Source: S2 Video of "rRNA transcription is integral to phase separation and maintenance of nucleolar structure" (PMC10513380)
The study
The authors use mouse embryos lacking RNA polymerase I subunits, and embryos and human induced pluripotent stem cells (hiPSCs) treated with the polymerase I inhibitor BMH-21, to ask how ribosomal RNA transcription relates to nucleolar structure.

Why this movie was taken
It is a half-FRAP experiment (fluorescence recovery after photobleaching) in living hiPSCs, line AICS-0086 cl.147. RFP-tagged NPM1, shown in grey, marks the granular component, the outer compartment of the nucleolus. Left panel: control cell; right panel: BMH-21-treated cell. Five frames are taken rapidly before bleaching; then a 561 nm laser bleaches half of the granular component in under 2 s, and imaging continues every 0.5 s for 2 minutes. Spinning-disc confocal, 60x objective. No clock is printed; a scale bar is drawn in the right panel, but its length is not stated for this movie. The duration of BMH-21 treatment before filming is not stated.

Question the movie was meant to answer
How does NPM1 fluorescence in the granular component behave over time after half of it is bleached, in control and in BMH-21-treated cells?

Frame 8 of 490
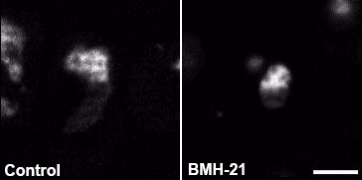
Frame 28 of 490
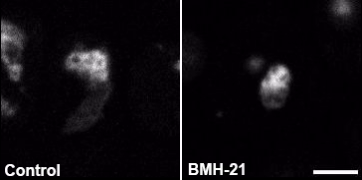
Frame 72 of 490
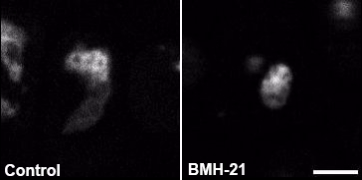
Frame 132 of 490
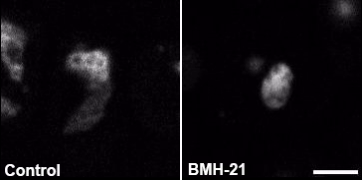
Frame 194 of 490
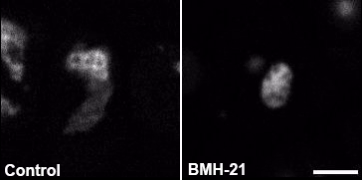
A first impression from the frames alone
The bleached lobe refills almost evenly along its length instead of from the neck outward. Seen: after bleaching, signal returns at the tip nearly as early as beside the neck (frames 28, 72). The lobe stays close to uniform while it brightens, and the steep drop stays beside the neck. Established: slow diffusion through one continuous granular component should give a front or long slope reaching the tip last, and NPM1 also exchanges with the nucleoplasm. Inference: much of the label may enter across the whole lobe surface after leaving the bright lobe into the nucleoplasm, or mixing inside the lobe may be fast behind a slow entry. Half-FRAP in such a nucleolus would then report release and recapture as well as internal mixing. Out-of-focus granular component or reversible RFP darkening could mimic the earliest part.

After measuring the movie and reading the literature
Bleached nucleolus half refills evenly, not neck-first
In the one untreated cell filmed, the bleached half of a nucleolus regained its NPM1 signal almost equally fast along nearly its whole length while the bright half faded about evenly, as if protein were exchanged over the whole lobe rather than creeping in from the bright side; how it travels was not tested.

This rests on one control nucleolus (1 of 1), one optical plane; no z-stack, fixed-cell bleach or second control cell was available, so cause and route are untested.

The lower lobe of a bent nucleolus is bleached to about 12% of its NPM1 signal and filmed for two minutes. If NPM1 mainly crept through the granular component (GC) from the bright lobe, the neck side should refill first and the tip last. Beyond a short slope beside the neck, it does not: all segments from 66 to 106 px gain about 0.06 by 10 s and 0.18-0.20 by 115 s, with half-times of 31.5-32 s. The far/near gain ratio is 0.98 at 10 s and 0.77-1.02 across display gammas and drift choices; the far part does lag by 11-12% later. An apparent fall at the tip was drift.

The bright lobe dims about evenly, by about 0.3, with no extra loss towards the neck, while a neighbouring nucleolus loses about 3%. So signal leaves one lobe and appears in the other while the step between them persists.

GC-only models with two or three mobile classes and a neck barrier fit the early dark lobe about two to three times worse than slow diffusion plus two-rate exchange. I therefore favour exchange over the whole lobe (about 68%). Whether molecules enter over the surface, as the first reader proposed, or are released and recaptured throughout the volume is not settled. The rim does not lead the core at 10 s (0.000 +/- 0.005), which rules out surface entry into a thick, slow lobe (predicted 0.048-0.062). But a thin lobe with a fast class predicts about 0.01, within error, and the rim does lead slightly at 60 s (0.017 +/- 0.006). The volume model also overshoots at 115 s (0.230 against about 0.20). Unbleached GC above or below the plane is possible. Reversible darkening may add to the first seconds.

The paper already allows for two supplies and measures whole-nucleolus recovery, about 0.12 against 0.20 for half-bleaching. It reads the faster time as viscosity and shows averaged curves and stills. If exchange dominates generally, that time would not be a clean viscosity measure; one cell cannot show this. Its Fig 3L "1 min" still shows a nearly full lobe, unlike the movie at 60 s (about 0.27), and deserves checking.

Even, exchange-limited recovery is a known kind of result. The nearest work, half-FRAP of nucleolar NPM1, reads the dip as internal mixing from half-averages. New here is only the profile along one nucleolus.

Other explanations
1. Surface uptake from nucleoplasm (first reader's main idea), about 28%, part of the 68% above. For: whole-nucleolus bleaching recovers to about 0.12 against about 0.20 for half (S4I, K), so supply from outside this nucleolus is probable. A flat lobe 10 px thick with a fast-moving fast class predicts rim leads of 0.009-0.011, within error of the data. Against: if the lobe is 20-30 px thick and all material moves slowly, the 10 s lead should be 0.048-0.062, and the data show 0.000 +/- 0.005. Lobe thickness is unknown. My earlier in-plane-only simulation overstated the case against this rival.

2. Fast mixing inside the lobe behind a slow neck, 13%. For: two-class diffusion with a neck barrier gives a fairly flat far lobe. Against: worse early fit (0.0177 against 0.0092); a single class with D 12 gives 0.01 at 86-96 px at 10 s, data 0.056. A fast minority pool inside the GC would look much like the favoured reading.

3. Unbleached GC above or below the plane, 12%. Not excluded without z-stacks; it would have to run evenly under the whole lobe.

4. Reversible dark state of the tag, 4% as main cause, about 30% as a contributor to the first 4 s. Against: the bright lobe loses 0.05-0.08 over the same first 10 s while the neighbour is steady; the rise lasts 2 min; the fits gave this term zero weight. No fixed-cell control.

5. Display, drift or acquisition bleaching, below 3%. Survives gamma and drift variants.

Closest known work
Nearest: PMC9758202 (MOCHA-FRAP; passages opened). Half-FRAP including NPM1-GFP in nucleoli; the dip of the unbleached half is read as preferential internal mixing behind an interfacial barrier. Same: a strong dip of the unbleached half. Differs: signals averaged per half, and the boundary theory assumes bleached molecules are diluted in a large surround. Left as new: the position-resolved profile in one long nucleolus, which shows such a dip without a visible front beyond the neck.

PMC8580480 (passages opened). Reconstituted droplets, spatial FRAP fits; a fast uniform recovery of unknown cause, typically under 5% of pre-bleach signal. Same: an early even rise. Differs: in vitro, whole bleach, then inward diffusion.

PMC11424094 (passages opened). Theory: uniform recovery marks interface-limited exchange with fast internal mixing. Differs: whole droplets, no persistent internal step. It supports rival 1 as a serious alternative.

PMC3595268 (passages opened). NPM-ECGFP FRAP in U2OS nucleoli: half-time 4.3 s, 89% mobile. Differs: no half-bleach or profile; faster and more complete than here.

PMC4786410 (opened). Nothing relevant in the passages returned.

Search results only: PMC8205911 (binding-plus-diffusion FRAP), PMC13645380. That binding-limited recovery looks uniform is established knowledge, not checked in a paper here.

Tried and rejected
- First profile, without drift correction: a false fall to the tip (0.19 in the last bin); gone after lobe registration.
- First fitting script: failed on an optimiser argument.
- Single-class diffusion, diffusion plus immobile part, single-rate exchange, reversible-dark term: worse fits or zero weight.
- In-plane surface simulation: seemed to rule out surface uptake (rim 0.061, core 0.003 at 10 s). Withdrawn as a general rejection: with entry from above and below and two rates, a thin lobe or fast class is not excluded.
- Nucleoplasm ring intensity: too near background and lobe glare to show the route.
- Horizontal streaks before the bleach: stripe the normalised maps, so wide bins were used.
- BMH-21 panel: models not separable (BIC -464 against -467).

